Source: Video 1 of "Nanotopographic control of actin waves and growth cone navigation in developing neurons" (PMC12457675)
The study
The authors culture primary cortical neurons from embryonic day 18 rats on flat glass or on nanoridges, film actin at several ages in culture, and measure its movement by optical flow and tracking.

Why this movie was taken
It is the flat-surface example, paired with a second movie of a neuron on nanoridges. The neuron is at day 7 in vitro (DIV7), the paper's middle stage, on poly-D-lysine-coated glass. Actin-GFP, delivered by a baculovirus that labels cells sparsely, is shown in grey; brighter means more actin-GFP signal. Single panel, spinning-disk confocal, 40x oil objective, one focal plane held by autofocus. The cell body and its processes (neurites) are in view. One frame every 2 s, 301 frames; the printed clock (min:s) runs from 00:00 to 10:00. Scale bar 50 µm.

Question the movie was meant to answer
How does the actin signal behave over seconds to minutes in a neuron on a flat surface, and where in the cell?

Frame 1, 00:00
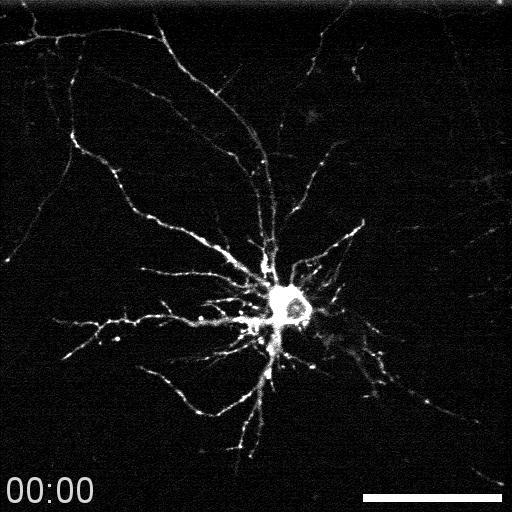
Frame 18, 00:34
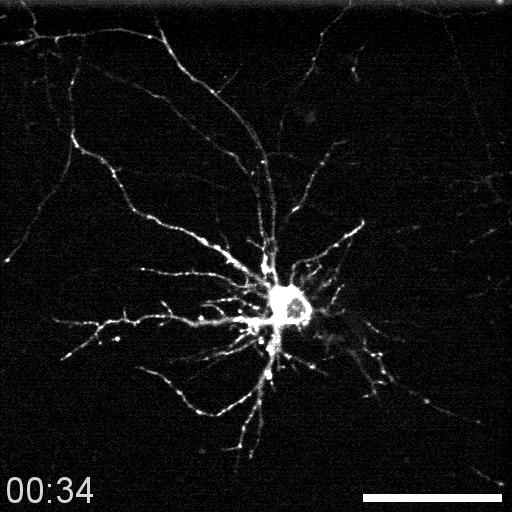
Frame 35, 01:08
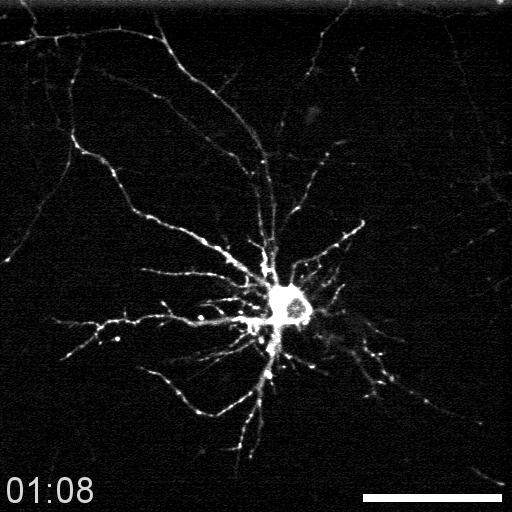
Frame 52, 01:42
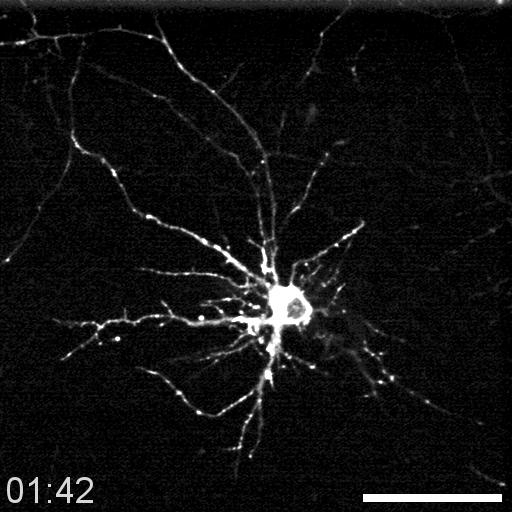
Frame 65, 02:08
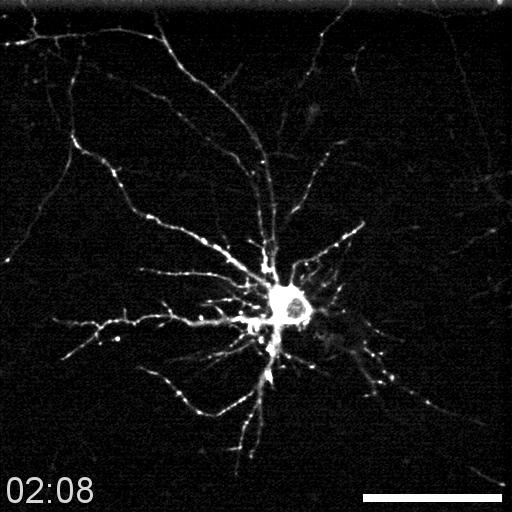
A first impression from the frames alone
One dense actin patch creeps distally along a stationary neurite while all larger landmarks stay fixed. Seen: the patch's centre shifts about 3.3 µm away from the soma in ten minutes, by the notes' measurements. Both edges move distally (about 4 µm at the front, 2 µm at the rear), while the fork, the shaft and the soma do not move. Established: actin waves in younger hippocampal neurons travel distally at 2-3 µm/min [PMC4805541], several times faster than the roughly 0.3 µm/min here, and dendritic actin patches are usually treated as local sites where filopodia start. Inference: this is something between the two, a patch that translocates. It could be a slow or stalled wave, a treadmilling Arp2/3 network with assembly biased to its distal side, a network dragged by motors or membrane flow, or a broad-based protrusion sliding along the shaft.

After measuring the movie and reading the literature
A dense actin patch creeps slowly along a neurite
In one young neuron on flat glass, one dense actin patch nearly doubles in size and its centre moves about 3 µm away from the cell body in ten minutes while the cell body and the branch point stay still; it resembles a slow version of known growth-cone-like actin waves, but the cause was not tested.

One patch in one neuron moves; why it moves is untested. The movie has no bleaching, inhibitor or volume fill, and much of the patch is clipped white.

The patch sits on the outer edge of the neurite below the soma, above a fork. Over ten minutes its segmented centre shifts 3.25 µm distally, about 0.30 µm/min at three high thresholds, against noise near 0.1 µm. The soma, the branches below the fork and a distant region stay within 0.22 px. The zone ahead brightens from 35 to 247 and the zone behind dims from 210 to 141 while the shaft beside it holds steady, so clipping alone does not make the result.

Several measurements weaken a simple picture. The patch nearly doubles in area. It nearly stops for two minutes, when its rear edge moves back toward the soma. Without segmentation, the centre of a fixed box moves only 1.0-2.2 µm, since static shaft is included. Nor is it shown to be unique: at the same threshold only 4 or 5 of 15 bright objects could be followed, and one or two pieces near the soma moved up to about 1.5 µm.

From the first frame a filopodium leaves the distal side; the patch floods its base by about two minutes and ends as a bright distal arc with a dim centre. A small growth-cone-like region that adds actin in front and later loses it behind would look like this. That is inference. A lamella at the base of a nascent branch is a close rival; no branch had grown by the end.

The nearest known result is the growth-cone-like actin wave, which widens the shaft and travels distally at 2-3 µm/min in younger neurons. Fly dendritic actin blobs average 1.4 µm/min and stall where branches later form; older dendritic patches hold position for an hour. What is left as new is only the low speed, in one patch at DIV7.

The nanoridge movie gives weak support. In a hand-chosen strip a filopodia-bearing domain shifts 4-5 µm distally at about 0.5 µm/min, but it splits, jumps back and defeats every automatic tracker. Two unlike examples do not make a class.

The paper does not mention the patch in what I read. All five figures and Suppl. Figs 1-3 were opened. It appears unmarked in Fig. 1a. The analysis drops tracks slower than 5.4 µm/min, and its plotted tracks last under 40 s, so creep over ten minutes would not show as one track. A modest, unreported case of a familiar behaviour.

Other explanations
1. Nascent-branch or filopodium-base lamella that fills the base of an existing filopodium and the crotch above the fork: about 35%. For: the filopodium is attached from frame 1 and engulfed by about 2 min, and the patch grows; actin blobs stall where fly dendrites later branch, and actin patches precede exploratory filopodia. Against: the rear clears, and no branch extends by 10:00. It overlaps the leading reading. The deciding test, a longer movie, is not available.

2. Bodily transport by motors or membrane flow, or a broad protrusion sliding along the shaft: about 8%. For: centre and outline move. Against: area and shape change; front and rear move at different times. The deciding test (bleached or photoactivated marks) cannot be run.

3. Static swelling tilting through focus or only changing actin content: about 5%. For: single plane, no volume fill. Against: the outline moves and the adjacent shaft keeps its intensity, under autofocus.

4. Drift, bleaching or saturation alone: about 2%. Against: checks.

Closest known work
Nearest: PMC4805541 (opened), growth-cone-like actin waves that travel distally and widen the shaft. Same: morphology, direction, bulge. Differs: 2-3 µm/min, DIV1 hippocampal neurons, long travel to the tip. Left as new: only that one patch at DIV7 creeps about 7 times more slowly.

PMC5741660 (opened): waves at 2.2 ± 0.4 µm/min, filopodia and lamellipodia on one or both sides of the shaft, including on poly-D-lysine. Differs: speed, age.

PMC6168249 (opened): fly dendritic actin blobs about 3 µm long, mean 1.4 µm/min both ways, most at 0.9-1.9 µm/min, stalling at future branch sites. Differs: in vivo fly, faster; no new branch here.

PMC6669925 (opened): dendritic shaft actin patches relatively stable in position over 60 min at DIV16. Differs: older neurons; those stay put.

PMC4381785 (opened): actin patches precede exploratory filopodia. Differs: no creeping in the passages read.

PMC13538037 (opened): soma patches become waves entering one neurite. Differs: unpolarized stage.

PMC5372798 (opened): geometry sets wave initiation rate. Differs: DIV1-2.

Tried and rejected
Drift, bleaching and repeated frames: rejected. Dependence on one high threshold: slope the same at 180, 220 and 245, but unsegmented fixed-box shifts are smaller, 1.0-2.2 µm. Steady rigid translation: rejected (pause, rear reversal, growth). My earlier statement that the other masses are fixed is narrowed: only 4-5 of 15 objects could be followed at threshold 200, and one or two pieces near the soma moved up to 1.5 µm. Repeat in Video2 by automatic tracking: failed; only a hand-chosen strip shows it. The kymograph for the Fig. 1b wave used the wrong strip, so no same-movie speed comparison is claimed. The last literature search was refused at the limit.

